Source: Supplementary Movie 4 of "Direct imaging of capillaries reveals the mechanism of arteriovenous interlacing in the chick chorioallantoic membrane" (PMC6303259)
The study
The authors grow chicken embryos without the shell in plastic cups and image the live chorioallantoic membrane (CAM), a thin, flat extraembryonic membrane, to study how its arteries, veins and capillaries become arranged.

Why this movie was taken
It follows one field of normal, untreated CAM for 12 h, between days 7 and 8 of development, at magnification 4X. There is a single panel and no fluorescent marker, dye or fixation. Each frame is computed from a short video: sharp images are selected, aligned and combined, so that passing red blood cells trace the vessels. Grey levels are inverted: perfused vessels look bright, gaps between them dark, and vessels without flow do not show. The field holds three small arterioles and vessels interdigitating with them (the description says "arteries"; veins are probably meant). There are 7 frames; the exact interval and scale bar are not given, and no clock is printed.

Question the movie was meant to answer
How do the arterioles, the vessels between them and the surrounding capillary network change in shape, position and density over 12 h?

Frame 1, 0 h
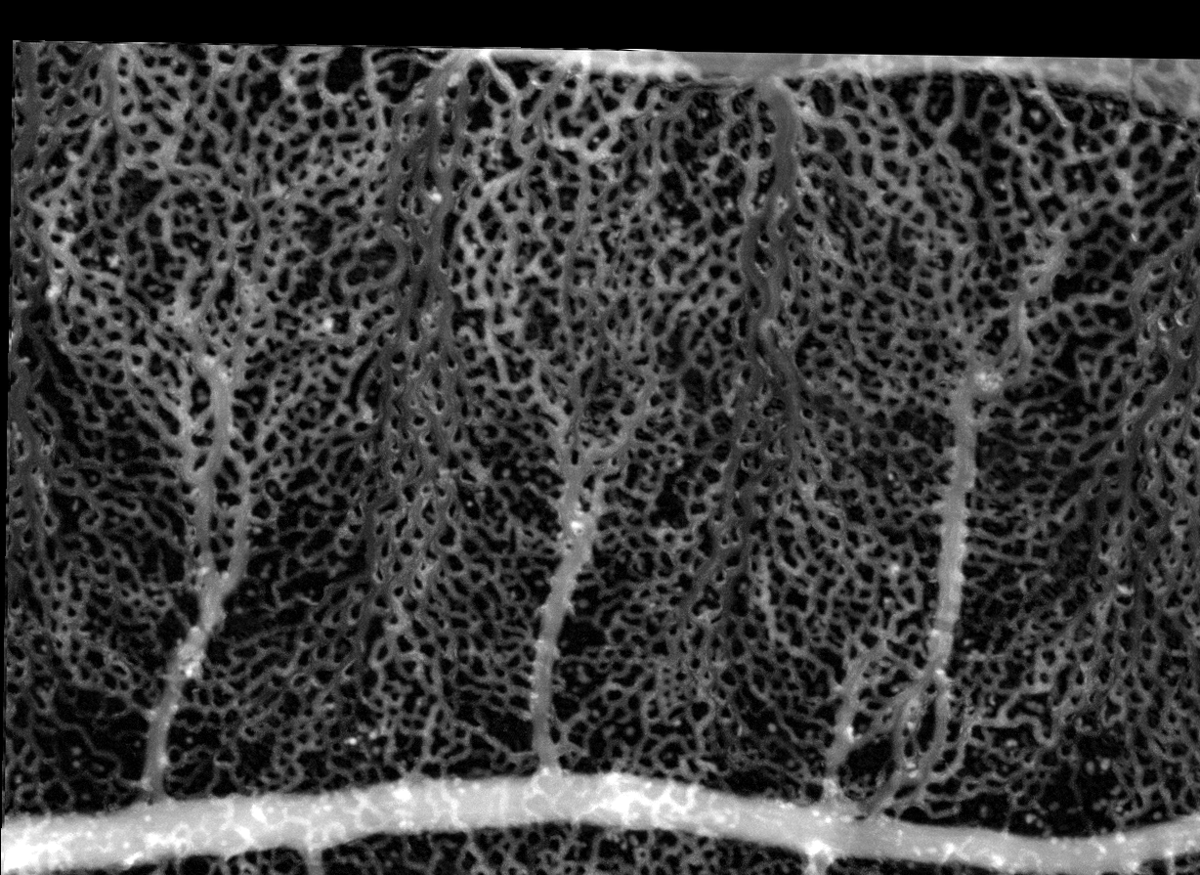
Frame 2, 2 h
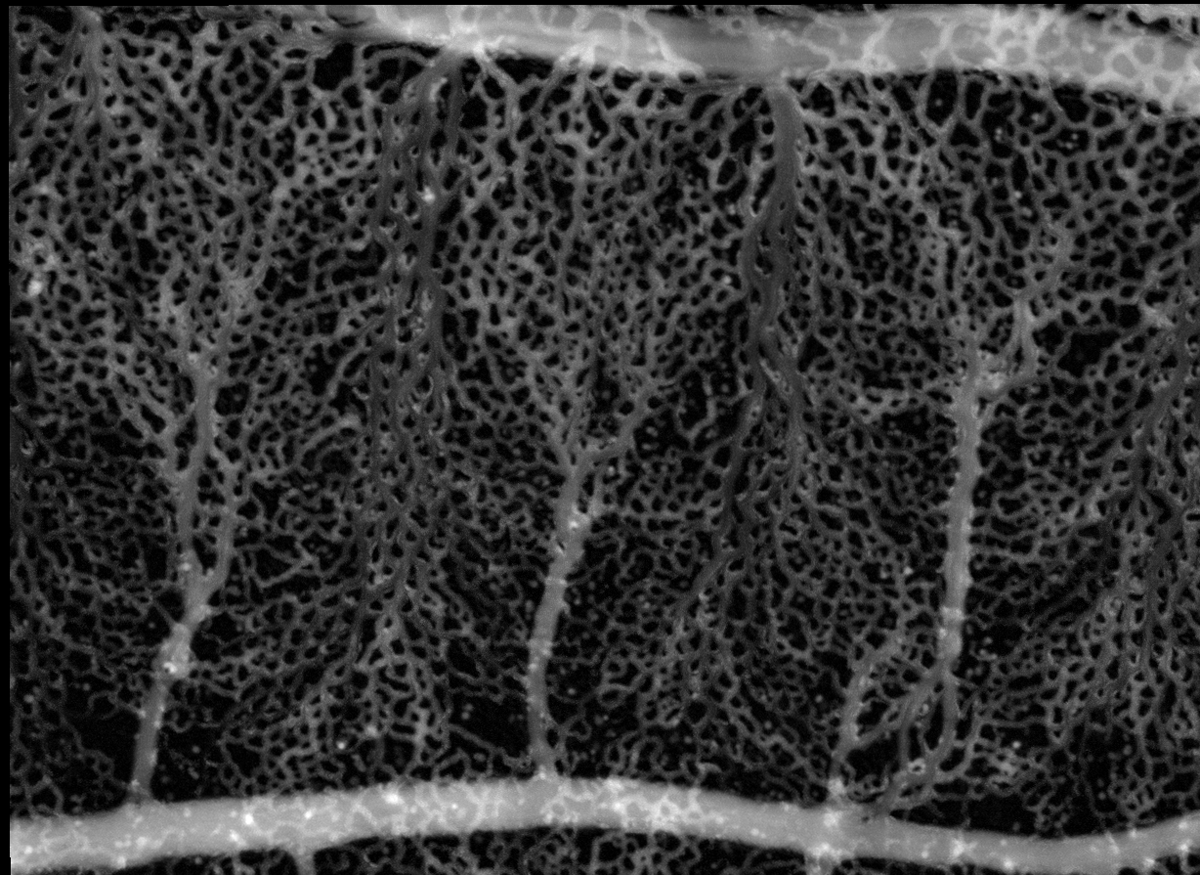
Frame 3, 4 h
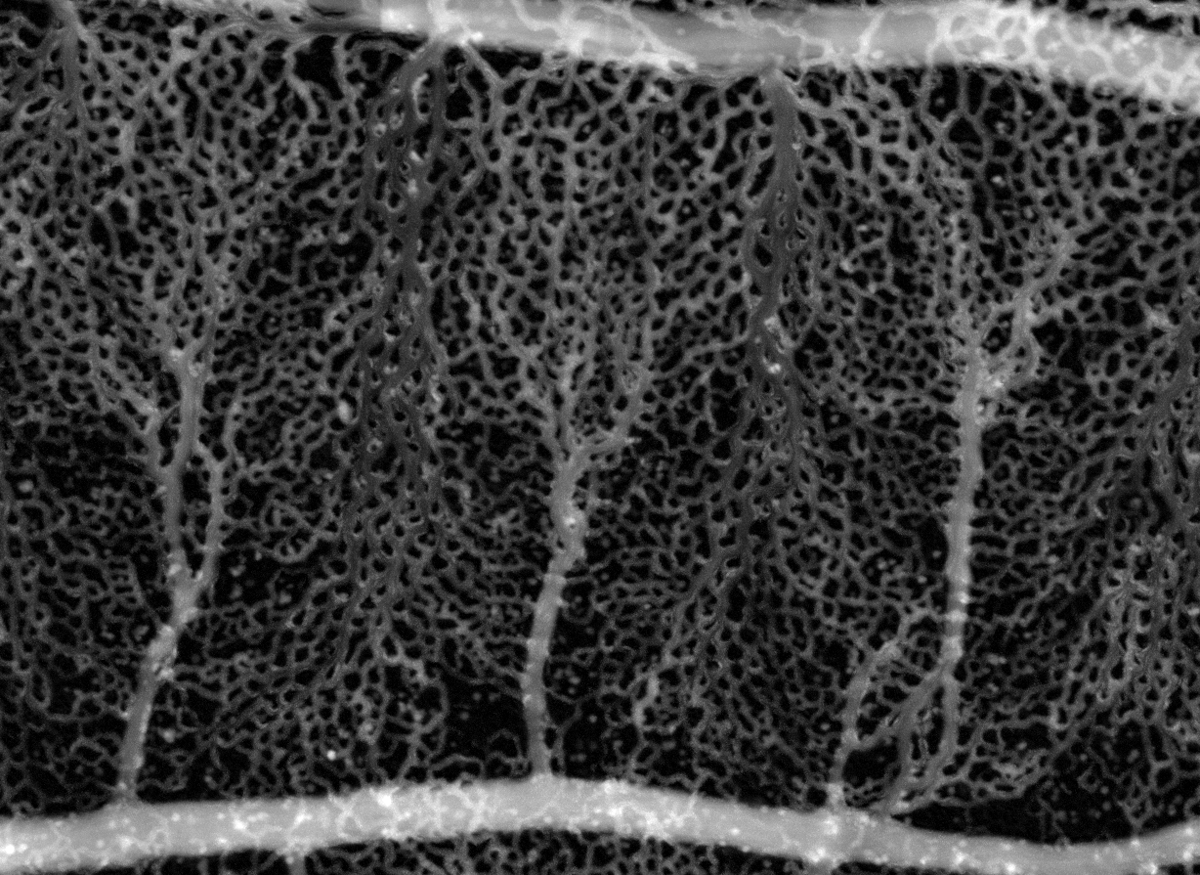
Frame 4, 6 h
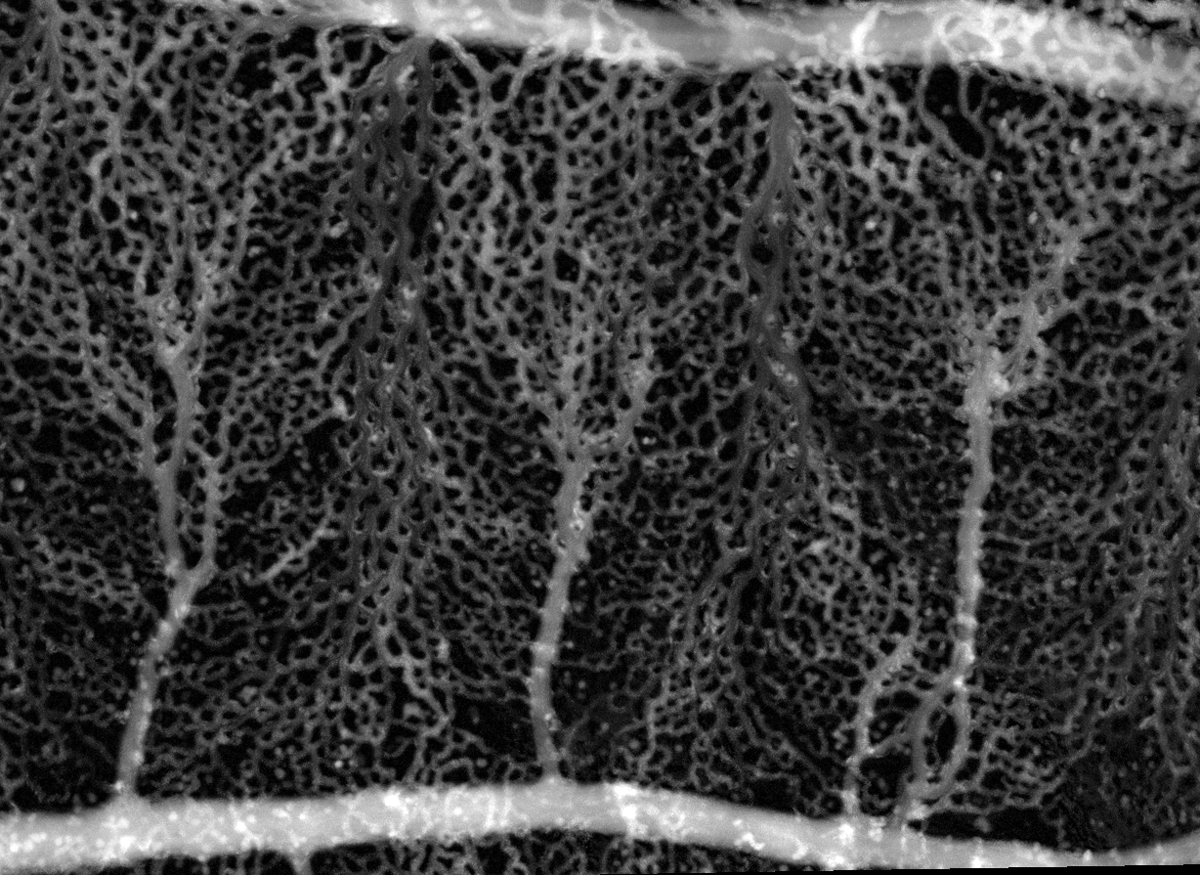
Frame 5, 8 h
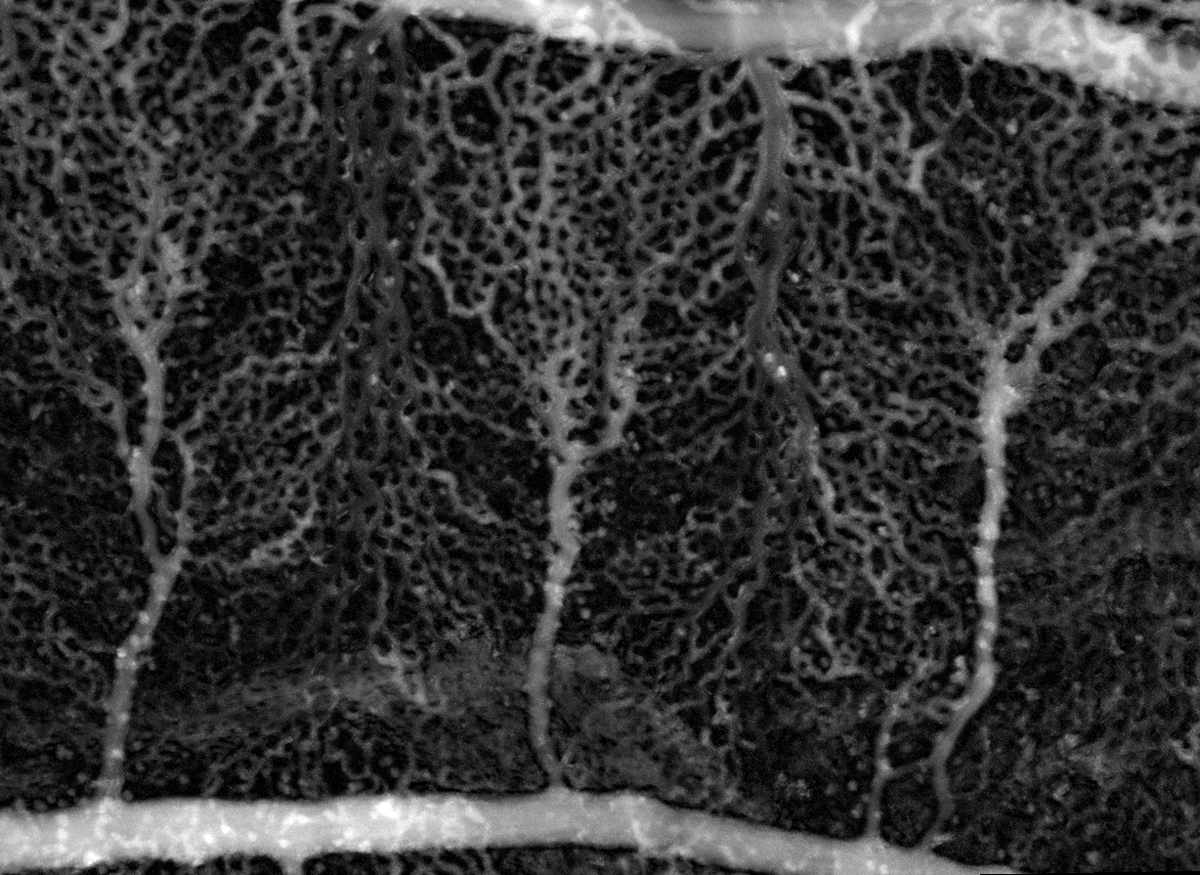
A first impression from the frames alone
A looping multi-channel root reduces to one main leg, abruptly at the last step. Seen: looped channels at 0 to 4 h become two smoother legs around an oval space at 6 h, then one curved leg at 8 h. The outer leg, similar to its partner at 6 h, carries no visible flow 2 h later. Inference: positive feedback between flow and diameter could make two near-equal paths unstable, with weak cross-links closing first and then one leg. A short channel where the lost leg ran is perfused again at 10 h, so loss from the trunk need not mean that the tube was destroyed.

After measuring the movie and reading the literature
Double arteriole root keeps one leg, loses another
In one of three small arteries in this chick egg membrane movie, a root with two similar feeding channels became a root with one, and a thin capillary-sized vessel was seen near where the lost channel had been.

What cannot be tested comes first. Cause needs red-cell velocity in both legs, labelled endothelium and frames minutes apart. None is available: Movie 3 shows the same field at the start, but speed could not be recovered. The first reader's bistability idea therefore stays untested.

What is seen is one event, in 1 of 3 arterioles. Small arteries in this membrane form by selecting channels from a capillary mesh. In frames 1-4 two channels of similar calibre feed the right trunk; in frame 5 one curved leg remains. Their widths overlap and the outer leg shows no measured thinning beforehand, though the spread could hide a small trend. Mapping the root forward from the surrounding capillaries puts the inner leg on the survivor, so the legs did not merge. Defocus is real in frames 5 and 7, but frame 6 is sharp and the wide outer leg is still absent.

Two parts of the observation need correction. First, 'no visible flow' at 8 h: a thin strand lies within about 7 px of the mapped outer leg. It exceeds all 18 background columns in 2 of 3 late frames, narrowly, and not at 12 h. It may be the shrunken leg or an unrelated capillary. Its gap from the trunk and its lower link are judged by eye; the scan did not prove them. Second, 'abruptly': between frames 4 and 5 the tissue deforms two to three times more than in earlier steps and resembles itself less. A longer interval or a growth burst would do this, and there is no clock.

Delamination, the authors' own process, could contribute: the right trunk narrows from 24 to 19 px at this step. Against this, it had already fallen from 27 to 22 px, and the other two trunks narrow by the end.

The left arteriole has a side channel that by eye also detaches above and stays joined below. It is not a root, and its thinning is within the spread. None of five other movies gave a clear repeat; four were viewed as thumbnails.

The source text, supplement and Figures 2, 4 and 6 do not report the event. The nearest opened paper describes parallel channels resolving to one, with regression of weak segments, in this membrane; zebrafish loops prune after flow falls. This is a single new case of a known kind. A capillary remnant of the lost leg is possible, not shown.

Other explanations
1. Flow-diameter bistability, the first reader's idea, as the specific trigger (about 0.3; a form of the best explanation). For: near-equal legs end as one. Against: no measured divergence at 0-6 h. Flow is unreadable: Movie 3 absorbance varies within a leg (inner 0.33-1.04, outer 0.35-0.55) and lag-1 correlation is about 0-0.3. Cross-links closing first was not quantified.
2. Mechanical pulling or squeezing in a growth burst or delamination (about 0.25). For: large strain at this step; the paper reports discontinuous dilation and squeezed parallel tubes. Against: surrounding capillaries still map smoothly; step 6->7 has similar y strain without another leg lost.
3. Merger of the legs (about 0.05). Against: legs map to separate positions; survivor about 17 px, no wider than one leg.
4. Defocus or missing red cells (about 0.08). For: frames 5 and 7 are poor there; the method shows only vessels with flow. Against: frame 6 is sharp and the wide leg is absent.
5. Plugging by cells (about 0.05). Not testable; the first reader's stated refuter remains open.
6. The strand is an unrelated or new capillary (about 0.35, independent of the loss). For: narrow contrast margin, none at 12 h, misfit up to 7 px. Against: it runs along the predicted path in frames 5 and 6.

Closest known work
Nearest: PMC8669669 (opened, passages), coalescent angiogenesis in the chick CAM. Same tissue and flow-contrast imaging; parallel capillaries become one vessel and less perfused segments regress. Differs: here a whole leg is lost or reduced at an arteriolar root rather than merged.
PMC3419171 (opened, passages), zebrafish midbrain: pruning prefers loops; velocity drops irreversibly about 142 min before diameter. Differs: other tissue, flow measured, endothelium labelled.
PMC6303259 (source, opened): squeezed parallel venous tube and delamination, not this event.
Abstracts only: PMC3795766 (zebrafish eye vessel pruning and detachment), PMC7909651 (model of bifurcation persistence), PMC4401640 (regression as anastomosis in reverse), PMC2911408 (CAM pillars).
Left as new: only one timed example at an arteriolar root, with a possible capillary remnant.

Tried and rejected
Hand-set width measurement discarded as unstable, replaced by traced paths. Movie 3 reading failed on array shape, rerun. Red-cell speed from Movie 3 rejected: low resolution, printed letter, little correlation between frames. Merger rejected by the warp. Global shrinkage checked: feeding artery mostly 48-55 px with single readings of 45 and 61, but all three arteriole trunks narrow over 12 h. Withdrawn on checking: that the junction is lost first; that contrast numbers prove the upper gap; that trunk narrowing is specific to this step.

